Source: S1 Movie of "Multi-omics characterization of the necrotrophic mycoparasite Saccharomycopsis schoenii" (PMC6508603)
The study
The authors combine genome sequencing, proteomics, transcriptomics and live-cell microscopy to study the yeast Saccharomycopsis schoenii, a candidate biocontrol yeast, and how it behaves towards other yeasts under different nutrient conditions. Baker's yeast, Saccharomyces cerevisiae, is the model partner species.

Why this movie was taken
It is the live-imaging part of the basic description of the two species grown together. Wild-type S. schoenii (no fluorescent label) is co-cultured with S. cerevisiae carrying GFP-tagged histone H4 (green, marks chromatin) on solid SD medium, which has glucose and nitrogen base but no amino acids. Grey is transmitted light (differential interference contrast) and green is GFP, overlaid in a single panel. The clock runs from 0 to 300 min over 61 frames, about 5 min apart. Scale bar 10 µm. The authors corrected drift in their movies; a white arrowhead on some frames is their annotation.

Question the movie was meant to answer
What happens to the cells of each species over time, in shape, size, growth and GFP signal, and does it depend on where they lie relative to the other species?

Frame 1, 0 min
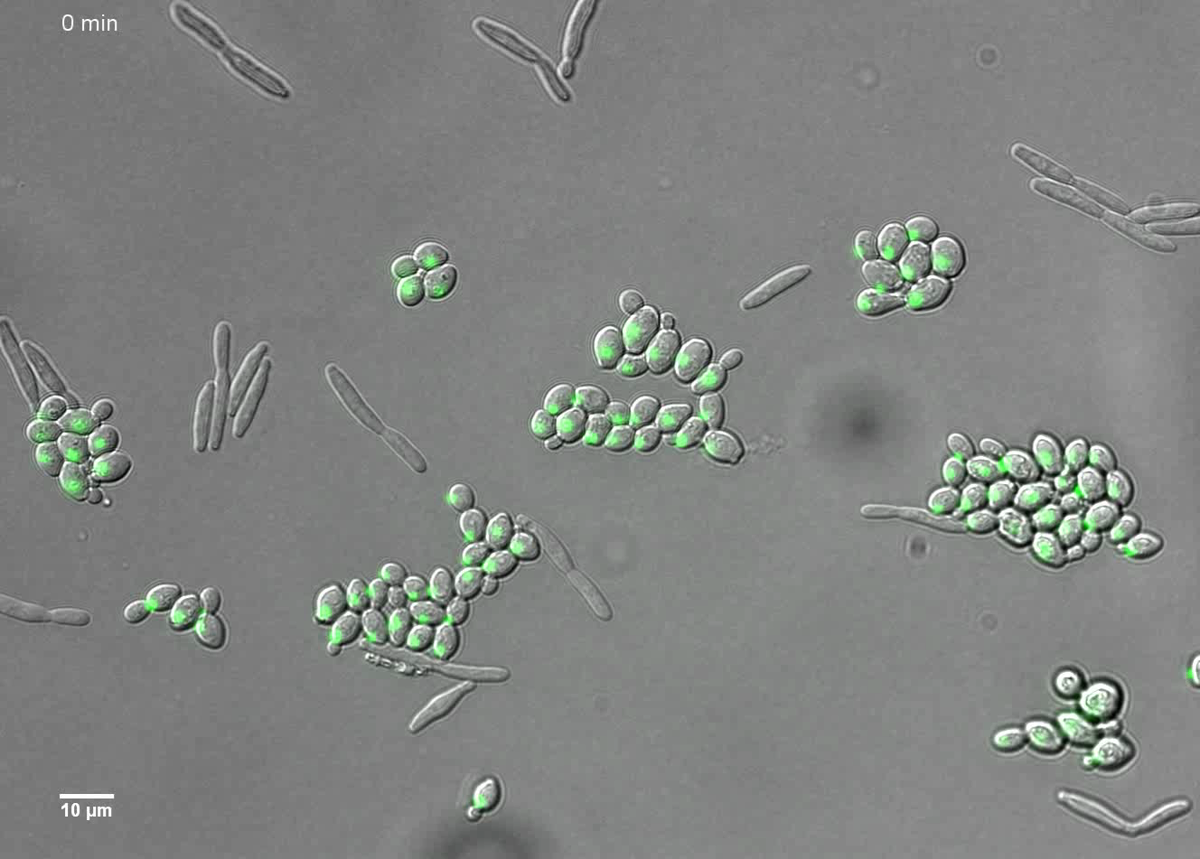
Two yeasts share a surface that supplies glucose and nitrogen but no amino acids. *S. cerevisiae* forms clusters of ovoid cells, many bearing buds, which fits recent growth. Histone H4-GFP packs with DNA into nucleosomes, so each healthy nucleus should give one compact spot that divides at mitosis and passes into the bud. Most cells show such a spot, implying intact chromatin; its frequent displacement toward the same side of the cell probably reflects imperfect overlay of the channels.

*S. schoenii* is the unlabelled partner, with slender, elongated cells often joined end to end, as expected when budding daughters stay attached. In other work, *Saccharomycopsis* species attack neighbouring yeasts through narrow penetration pegs and feed on their contents, and they cannot assimilate sulfate, so they need organic sulfur such as methionine. This medium could therefore make prey a valuable nutrient source.

The layout offers a built-in comparison: some *S. schoenii* cells touch *S. cerevisiae* clusters, while others lie well away. Most cells of both species look turgid and smooth-walled. One *S. cerevisiae* cell near a touching *S. schoenii* cell is already coarsely granular, and a shrunken, granular body lies beside another; both may be damaged or dead, but a single frame cannot show the cause.

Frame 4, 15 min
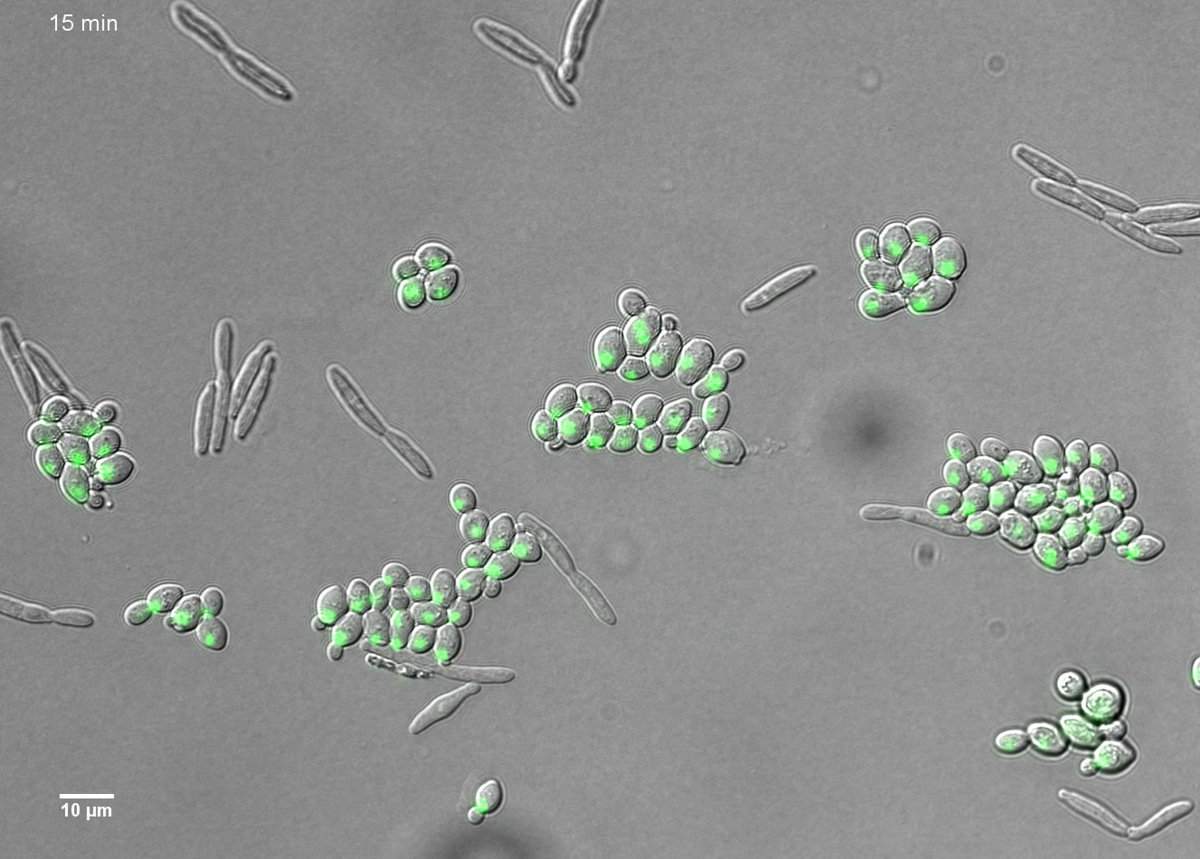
*S. cerevisiae* is already growing in these 15 minutes: the bud of an isolated mother, far from any *S. schoenii*, has widened from about 2.2 to 2.8 µm, a bud in the lower-right cluster has enlarged, and a new one is emerging in the small group below the left-edge cluster. Glucose and nitrogen base are therefore enough to keep these cells budding, at least for now. *S. schoenii* has changed less, its tips moving by under 1 µm, partly obscured by a change in focus. No cell has collapsed, and contact has made no difference. *S. schoenii* cells touching prey keep the same slender outline as distant ones, with no penetration peg resolved, and *S. cerevisiae* cells at the contacts remain turgid.

H4-GFP remains in compact spots that now sit more squarely inside their cells, supporting the view that their earlier offset was a channel mismatch rather than nuclear movement. The granular *S. cerevisiae* cell near the *S. schoenii* tip looks smoother, but focus changed too, so recovery or decline cannot be inferred. The shrunken body by the lower cluster is slender and aligned end to end with an *S. schoenii* cell, so it is more probably a collapsed *S. schoenii* cell than prey.

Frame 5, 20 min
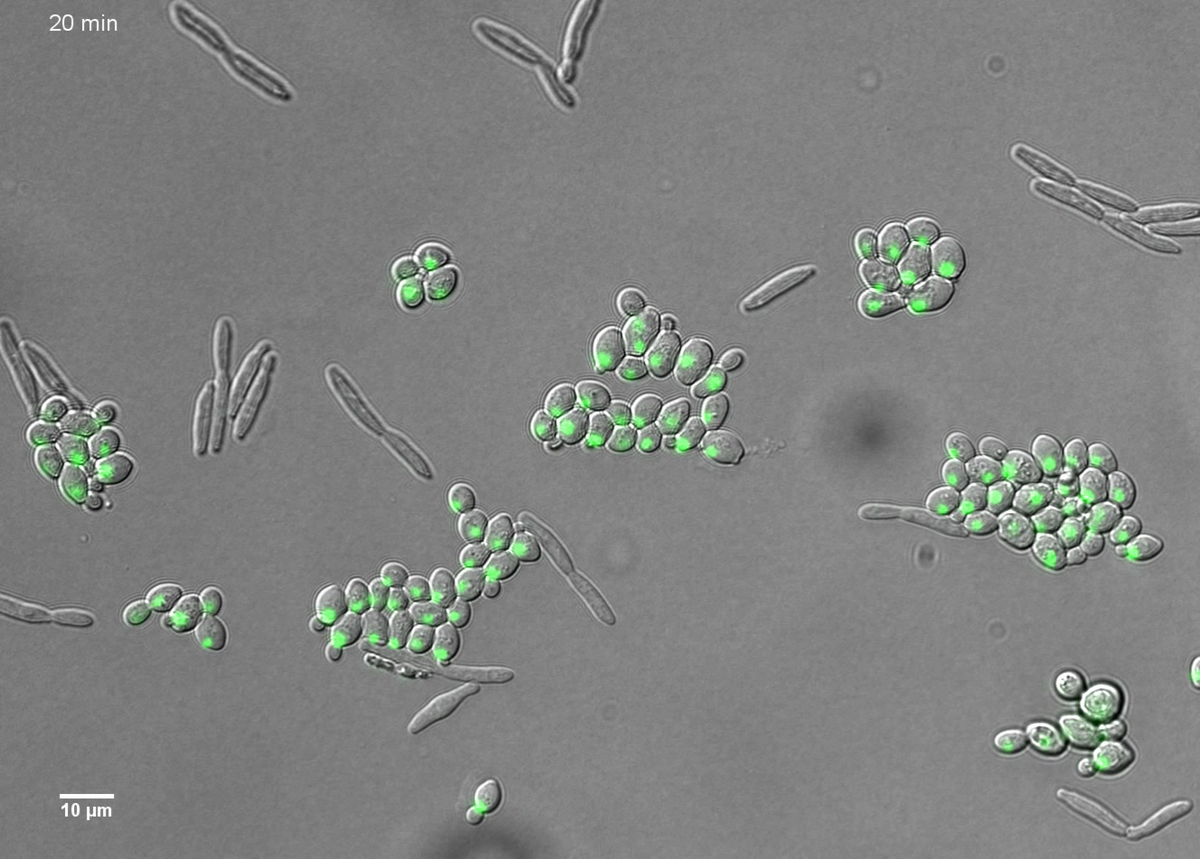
*S. cerevisiae* is dividing where no *S. schoenii* touches it: in the cell at the top of the central cluster, the H4-GFP mass, already stretched at 15 min, now forms two lobes along the axis toward its bud, as expected in anaphase. The bud itself still lacks a spot. In the large cluster, the *S. cerevisiae* cell at the tip of the touching *S. schoenii* cell keeps its smooth outline and compact H4-GFP spot, so its wall, turgor and chromatin appear intact. The *S. schoenii* cell has not lengthened or visibly narrowed into a peg, so contact alone has not yet produced a detectable attack.

The *S. cerevisiae* group near the lower *S. schoenii* pair differs from the other clusters. Several of its cells are coarsely granular, with H4-GFP spread more diffusely, and one now looks more mottled than at 15 min. Stressed or dying cells could lose nuclear organization this way, but these cells also sit at a different focal height, which blurs nuclei and exaggerates texture. The pair does not visibly touch them, so predation is not the evident cause.

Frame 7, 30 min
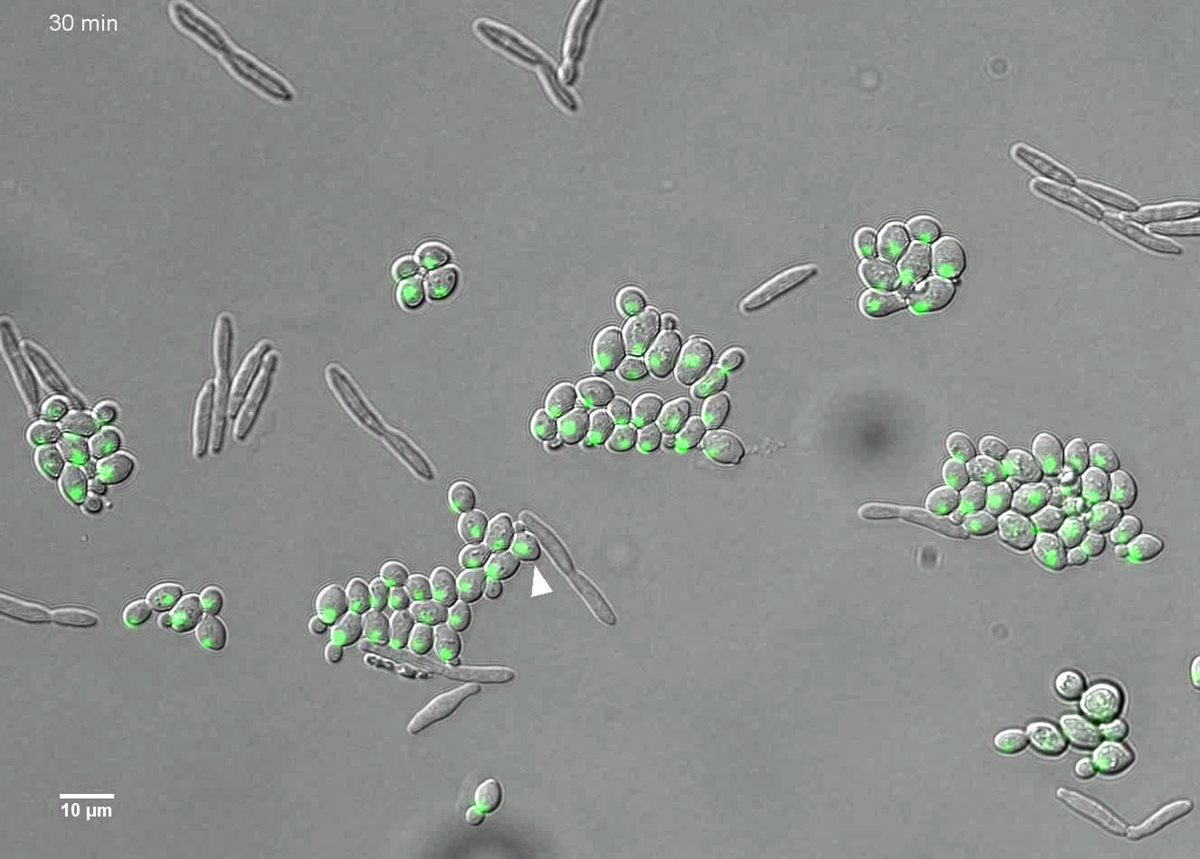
*S. cerevisiae* is still cycling away from *S. schoenii*. At the top of the central cluster, the division seen at 20 min has finished: the bud, then without signal, now holds its own H4-GFP spot and the mother keeps one. At the edge of the same cluster a second budded cell has entered anaphase, its H4-GFP stretching from a compact spot along the mother-bud axis to the neck. An elongating spindle, helped by dynein pulling on astral microtubules, is known to draw chromatin through the neck this way within minutes. These cells can therefore progress through mitosis without supplied amino acids.

The authors' arrowhead marks an *S. cerevisiae* cell pressed against the side of an *S. schoenii* cell. It remains plump, with a compact H4-GFP spot, and no peg is resolved, so any attack there is not yet visible.

Some *S. schoenii* cells without prey contact have begun slow tip growth: the upward tip in the group of four has gained about 1 µm since 15 min, and the chain pointing at the small *S. cerevisiae* group about 0.6 µm. The ends of cells touching prey have hardly moved.

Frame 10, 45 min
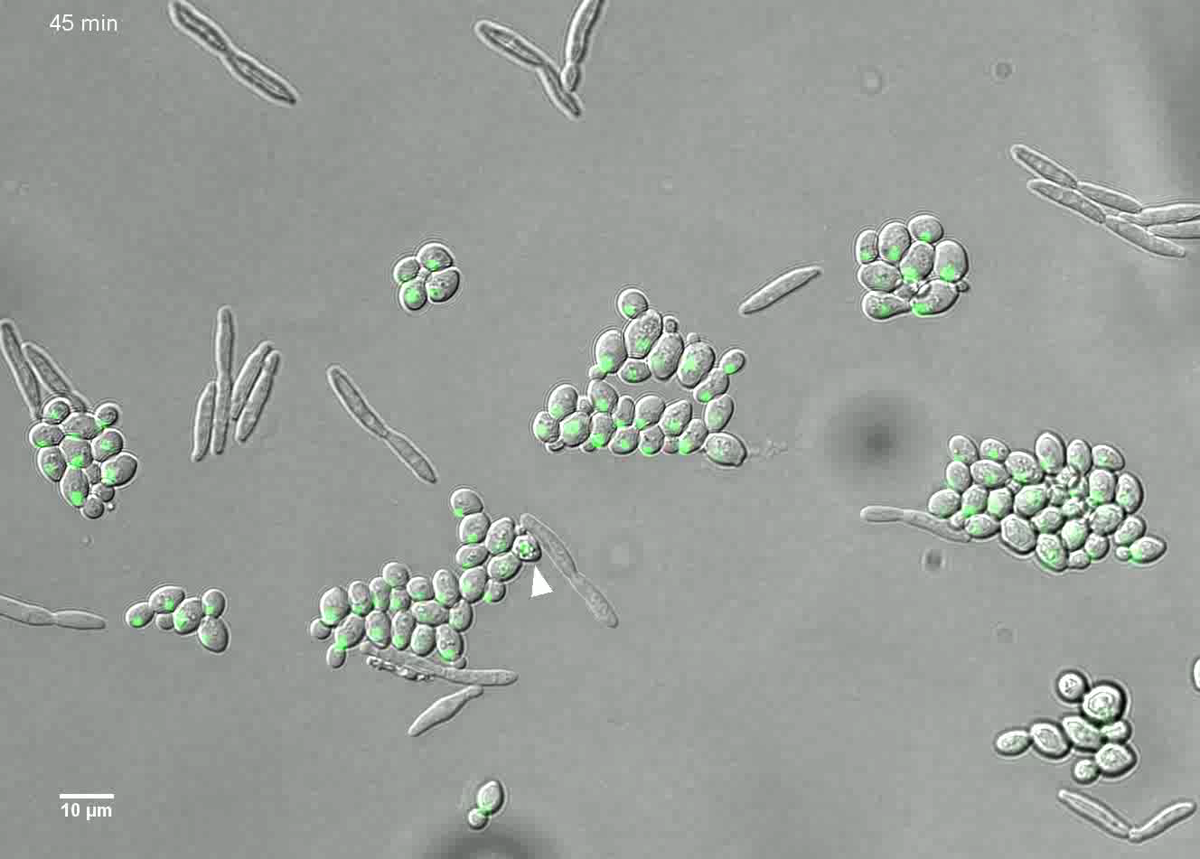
The first probable kill is now visible: the *S. cerevisiae* cell marked by the arrowhead, pressed against *S. schoenii*, has gone from plump and smooth to shrunken and coarsely granular. It was intact at 30 min, had a mottled cytoplasm and a dimmer, broken-up H4-GFP spot by 35, and was collapsing by 40–45, so the failure took minutes. A breach of wall and membrane would release turgor this quickly, making a penetration peg the likely cause, although none is resolved. H4-GFP remains in the collapsed cell but looks patchy rather than compact, suggesting that nuclear order is failing before the histone is lost.

Neighbouring *S. cerevisiae* cells stay turgid, which argues for a local attack rather than a widely diffusing toxin. Contact is not sufficient on this timescale, because prey touching *S. schoenii* at other clusters have not clearly collapsed.

The attacker has barely grown, whereas *S. schoenii* tips without prey gained about 0.7–1.5 µm in this interval. The fastest belongs to the chain, which is closing on the small *S. cerevisiae* group.

Away from predators, the *S. cerevisiae* cell seen in anaphase now has separate H4-GFP spots in mother and bud, supporting completed chromatin segregation. The dimmer spots elsewhere probably reflect focus.

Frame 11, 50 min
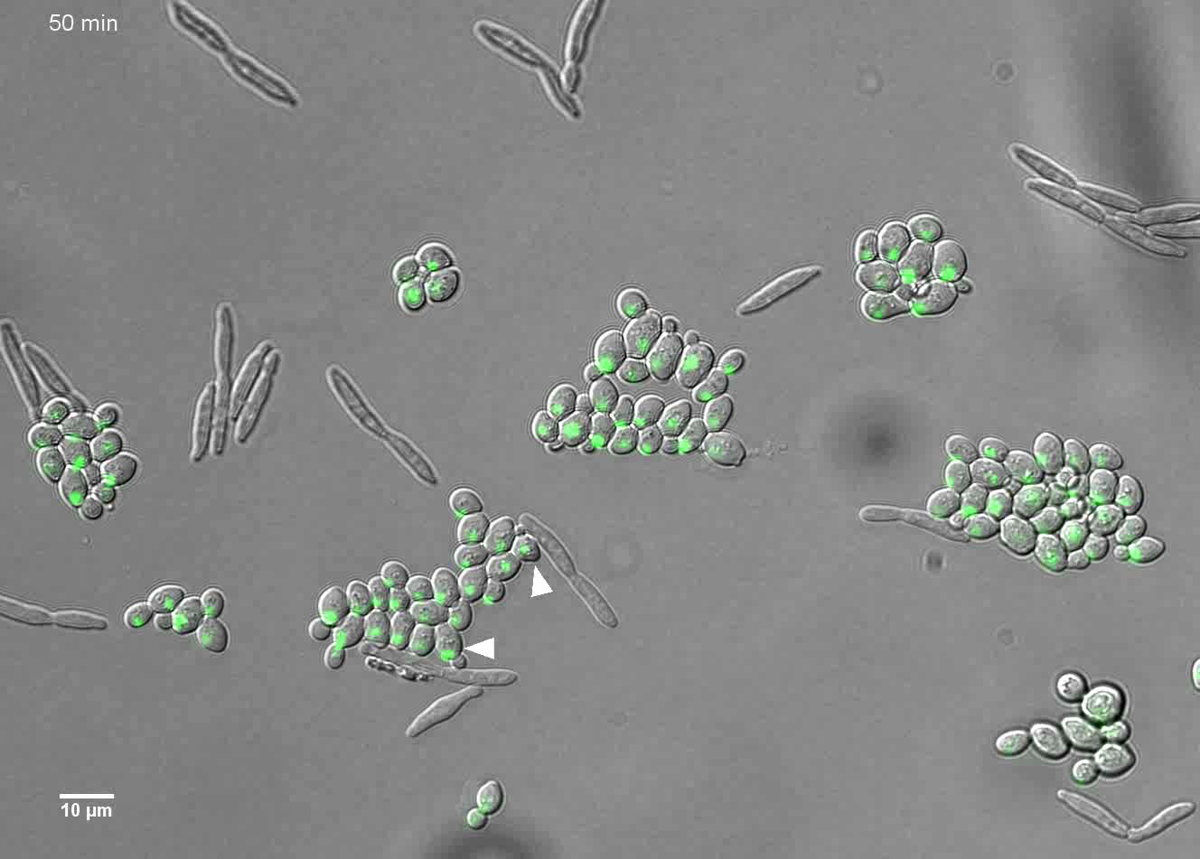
The collapsed *S. cerevisiae* cell at the first arrowhead has not regained its volume, which supports lasting loss of turgor and probably death rather than a brief osmotic shock. It stays small against the *S. schoenii* cell and still holds H4-GFP, so its contents have not been fully drained or degraded. Its smoother texture coincides with a change in focus and need not mean repair. The *S. cerevisiae* cells beside it remain plump, so damage has not spread through the cluster.

A second arrowhead now marks an *S. cerevisiae* cell at the lower edge of the same cluster, where it and its small bud meet another *S. schoenii* cell. This cell is still full and has a discrete H4-GFP spot, so wall, turgor and chromatin appear intact; no peg is resolved. It is a candidate target, not yet a visible kill. Near that predator's other end, an *S. cerevisiae* mother is in anaphase, its H4-GFP drawn through the neck into the bud, so prey close to a predator can still divide.

Several *S. schoenii* tips without prey keep creeping forward; the upward tip in the group of four has gained nearly 3 µm since 15 min. The ends of the two cells beside the arrowed prey have hardly moved, so any nutritional gain from the first attack is not yet visible.

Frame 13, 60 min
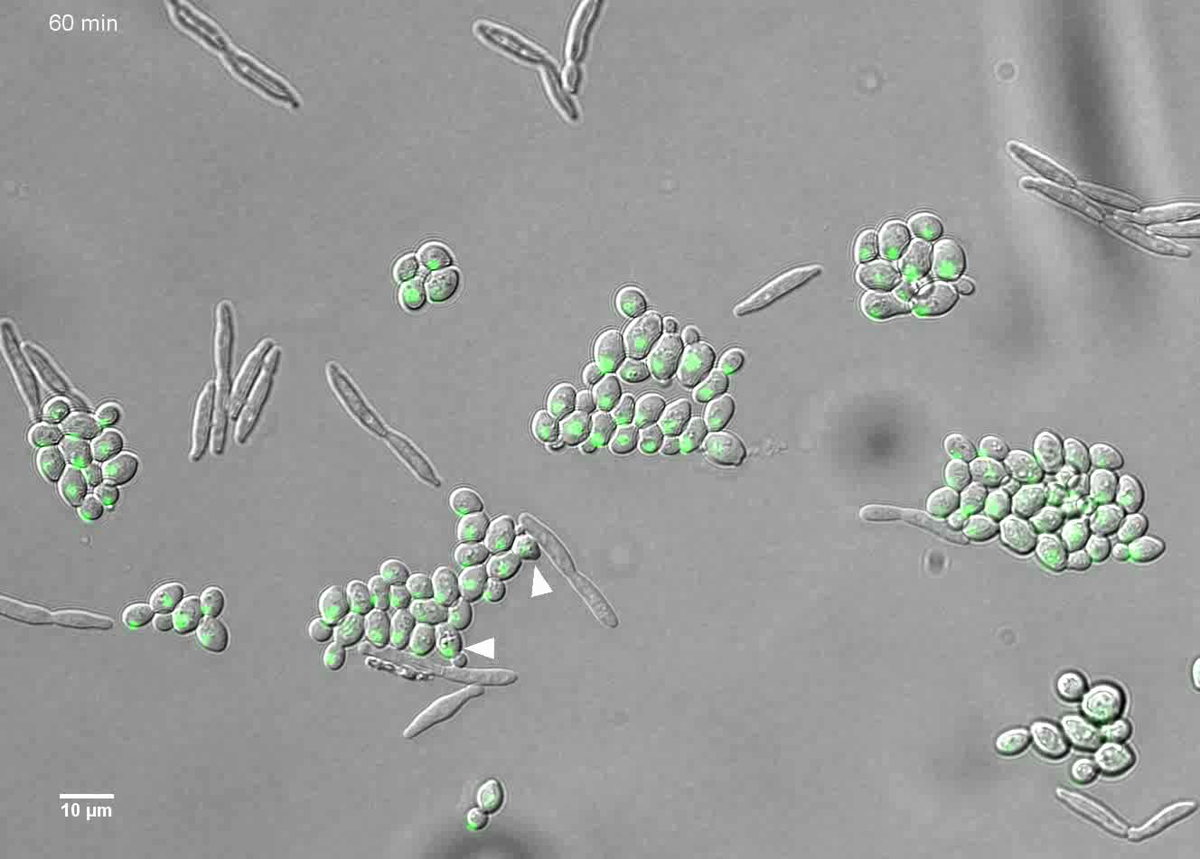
*S. schoenii* has probably made a second kill: the *S. cerevisiae* cell at the lower arrowhead, a plausible target at 50 min, still looked smooth at 55 but is coarsely granular by 60. Its outline has shrunk little so far, so the cytoplasm and vacuole are probably losing their organization before, or just as, turgor fails. H4-GFP persists in the lower part of the cell, so nuclear contents have not been lost. The attached bud keeps a rounded outline, but it may not survive: in other *S. schoenii* attacks, killing the mother also killed the connected daughter, even after mitosis [PMC11392346].

The adjacent *S. cerevisiae* cells remain full and smooth, and clusters away from *S. schoenii* show no comparable collapse. The mother in anaphase near the same predator now shares H4-GFP with its bud. A second abrupt, single-cell failure at a contact strengthens the case for local penetration over a diffusing toxin, although no peg is resolved. The first victim remains shrunken.

Both attackers' free ends stand still, while several tips without prey gained about 0.4–0.9 µm in these ten minutes, and the chain's tip has nearly crossed its gap to prey.

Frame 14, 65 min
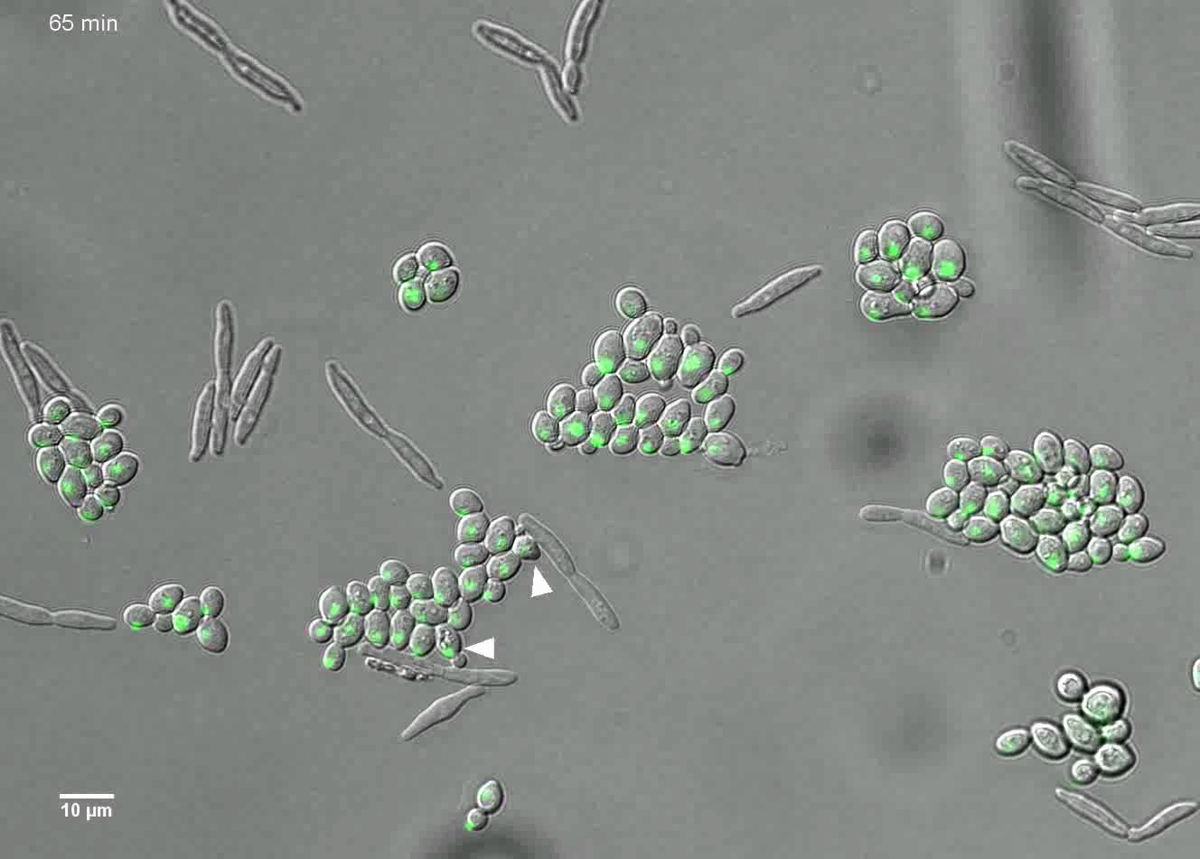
The second *S. cerevisiae* victim remains coarsely granular and its contents have not reorganized, supporting lasting damage rather than a passing disturbance. It still fills most of its former outline and retains H4-GFP, whereas the first victim had shrunk when its damage became obvious. Loss of internal order can therefore precede most of the volume loss, perhaps because the wall holds its shape or the breach leaks slowly. The small attached bud still looks rounded.

No further cell has clearly collapsed. *S. cerevisiae* beside the *S. schoenii* cell touching the large cluster remains full, with H4-GFP spots, so contact there has still not led to a visible attack after more than an hour. Clusters without predator contact also stay intact. Slightly crisper H4-GFP spots in several cells accompany a field-wide change in image tone and do not establish chromatin condensation.

*S. schoenii* growth differs with activity: since 45 min several tips without prey have gained about 1–2 µm, but the free ends of the two attackers almost nothing. In other work, *S. schoenii* halts daughter growth during an attack and resumes it afterwards [PMC11392346]. That would fit, although the large-cluster cell is also static without a visible kill.

